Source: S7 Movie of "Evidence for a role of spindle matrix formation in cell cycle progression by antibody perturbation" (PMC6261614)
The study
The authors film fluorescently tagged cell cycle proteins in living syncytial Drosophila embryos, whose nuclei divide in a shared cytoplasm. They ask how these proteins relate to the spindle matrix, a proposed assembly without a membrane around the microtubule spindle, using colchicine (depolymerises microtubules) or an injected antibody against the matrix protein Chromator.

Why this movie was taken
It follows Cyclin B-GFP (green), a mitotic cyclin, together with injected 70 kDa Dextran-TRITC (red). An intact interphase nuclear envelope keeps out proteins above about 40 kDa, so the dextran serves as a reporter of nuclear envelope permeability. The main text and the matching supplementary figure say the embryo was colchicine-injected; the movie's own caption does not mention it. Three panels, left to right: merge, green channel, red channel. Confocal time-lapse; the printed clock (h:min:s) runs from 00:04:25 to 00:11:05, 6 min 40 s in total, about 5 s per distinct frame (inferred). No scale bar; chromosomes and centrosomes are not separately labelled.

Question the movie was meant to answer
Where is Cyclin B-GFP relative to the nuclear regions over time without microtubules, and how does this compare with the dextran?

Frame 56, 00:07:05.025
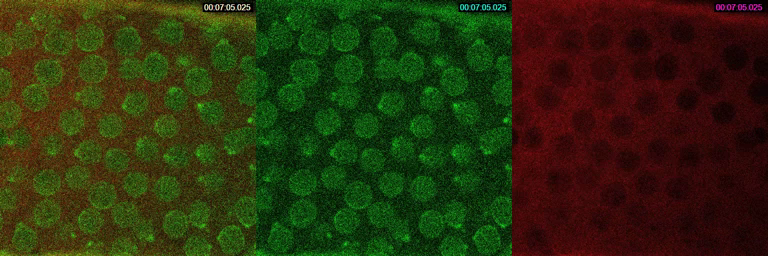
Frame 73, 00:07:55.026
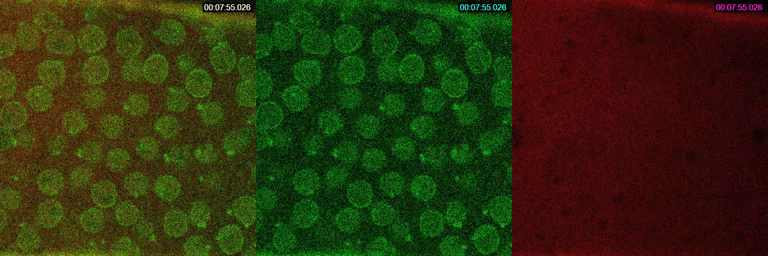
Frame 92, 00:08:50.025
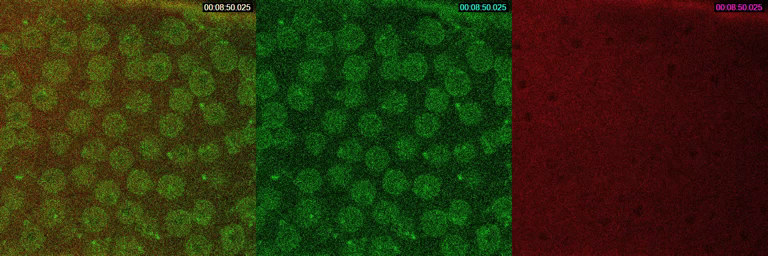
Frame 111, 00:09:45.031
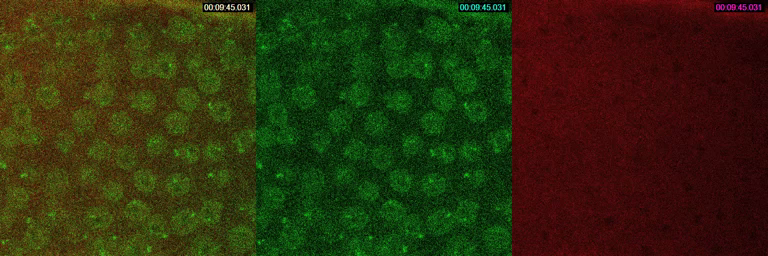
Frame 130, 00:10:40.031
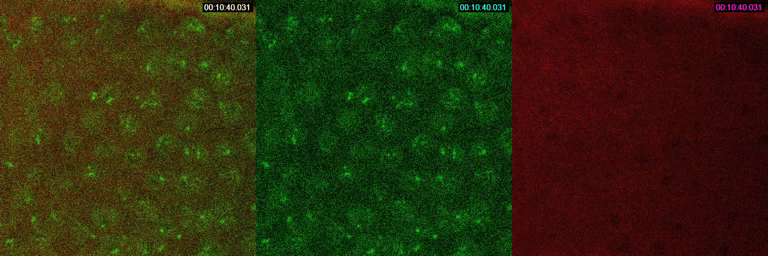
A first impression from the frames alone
Cyclin B stays in rounded regions for minutes after the size barrier has gone. Seen: dextran evens out in most regions by about 00:07:35, while Cyclin B-GFP remains distinct in nearly all of them at 00:09:45 with no spindle shape. Inference: passive size exclusion cannot easily hold it, so binding to a matrix, large partners or chromatin, or confinement by leftover membranes, must contribute. An organelle-poor nuclear space that simply offers more room to soluble protein is unlikely, because dextran should then be enriched there too, and it is not. This is the question the movie was made for, so it is important but not unexpected.

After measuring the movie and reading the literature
Cyclin B lingers after the nuclear barrier opens
In one colchicine-treated fly embryo, the mitotic protein Cyclin B stayed clearly enriched in all 36 former nuclei measured for about two minutes after a large inert sugar had flooded in, as the authors report, and then began to fade.

When a fly embryo nucleus enters mitosis its envelope becomes leaky. This movie asks whether Cyclin B then escapes when there are no microtubules to hold it.

The tests that would settle the cause are missing. There is no inert GFP of similar size, no FRAP, and no embryo in which the matrix is lost but the envelope opens. What follows about mechanism is therefore inference.

The observation is real, in one embryo and 36 measured nuclei. Dextran rose from 0.37 of its outside level to parity by about 8:05. Cyclin B-GFP stayed near 1.5 times the outside level. One minute or more after dextran entry, all 36 regions still exceeded 1.2, with dextran within 10% of parity in 33. At about 9:45 all 36 still did. Background discs gave 0.97 to 0.99, with 2 to 5% above 1.2. There was no clear release step, although 6 of 36 lost more than a tenth and none gained that much. The other colchicine movie of Cyclin B shows enrichment of 1.75 to 1.95, without a dextran reporter.

A simple barrier is unlikely: in another embryo dextran crosses the surviving ER shell within about a minute. Extra room in an organelle-poor space is a better rival. Against it, dextran reaches only 1.01 to 1.04 there, and Greatwall-GFP merely levels out, though in an embryo with microtubules. Tubulin enters from outside and overshoots to 1.59 under colchicine. I favour selective binding, without being able to name the partner. The first reader's dismissal of extra room from dextran alone is too strong: in worm oocytes an inert tetrameric GFP concentrates while a ribosomal protein does not.

The finding is not new. The source paper states it, plots it from this movie in S1 Fig, and debates binding against confinement. Its Fig 6C shows the matching tubulin result.

One departure deserves mention. The paper's plot stops at about 10:15 and is titled 'unchanged'. Relative to cytoplasm, diffuse Cyclin B fell in 35 of 36 regions by then, by more than a tenth in 25, and raw inside signal fell from 86 to 72 by the end while outside went from 56 to 53. Spots stayed sharp. S6 also declines, but its brightness changes at the same time. Destruction, escape, bleaching and shape change remain unseparated, so this is a caveat, not a discovery.

In short: confirmed, partly explained, already published.

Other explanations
(1) Organelle-poor space offers soluble protein more room: about 25% as main cause. For: the ER is strongly excluded in S18 (Pdi in/out 0.25-0.35, n=30-39 nuclei); PMC11222656 reports inert 128 kDa tetrameric GFP concentrating in worm oocyte nuclear volume. Against: 70 kDa dextran reaches only 1.01-1.04 in S18 and Greatwall-GFP about 0.97 in S15. The first reader's dismissal from dextran alone is too strong: probes differ in the worm study, where a tagged ribosomal protein only equalised, and it states that dextrans concentrated in fly embryos in Yao 2012. 
(2) Leftover membrane confining Cyclin B: about 10%. For: an ER shell persists in S18. Against: dextran goes from 0.16 to 1.04 in about a minute there; a large or immobilised complex is not excluded. 
(3) Slow exit still in progress: about 7%. Against: no detectable step for 95 s. For: the later fade, 35/36. 
(4) Bleed-through, bleaching, drift, duplicates: under 3%; the two contrasts change independently and the null is clean.

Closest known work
Nearest: PMC6261614 (opened), same movie and same conclusion; what is left is only per-nucleus counts, dextran alignment and the late fade. PMC11222656 (opened): worm oocytes; tubulin and inert tetrameric GFP concentrate in the nuclear volume at breakdown, a ribosomal protein does not; it favours volume exclusion. Same phenomenon, different organism, proteins and mechanism. PMC4114980 (opened): Chromator binds free tubulin; cites 1.6-fold tubulin enrichment in colchicine-treated fly embryos, close to my 1.59 in S10. PMC3442402 (Yao 2012) and PMC4555823 (Schweizer 2015): tried, not available, known only through the above. Seven searches found no other Cyclin B and dextran test.

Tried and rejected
57 repeated frames removed. Drift handled by tracking each nucleus. General defocus for the fade: spot sharpness 21-22 and hole depth 0.845-0.856 are nearly steady; a brief dip at 10:45 is a disturbance with tracking errors. Nulls of checks replaced by the masked null of a check. First S10 segmentation found too few nuclei, replaced in a check. S13 Polo was looked at only, not measured.

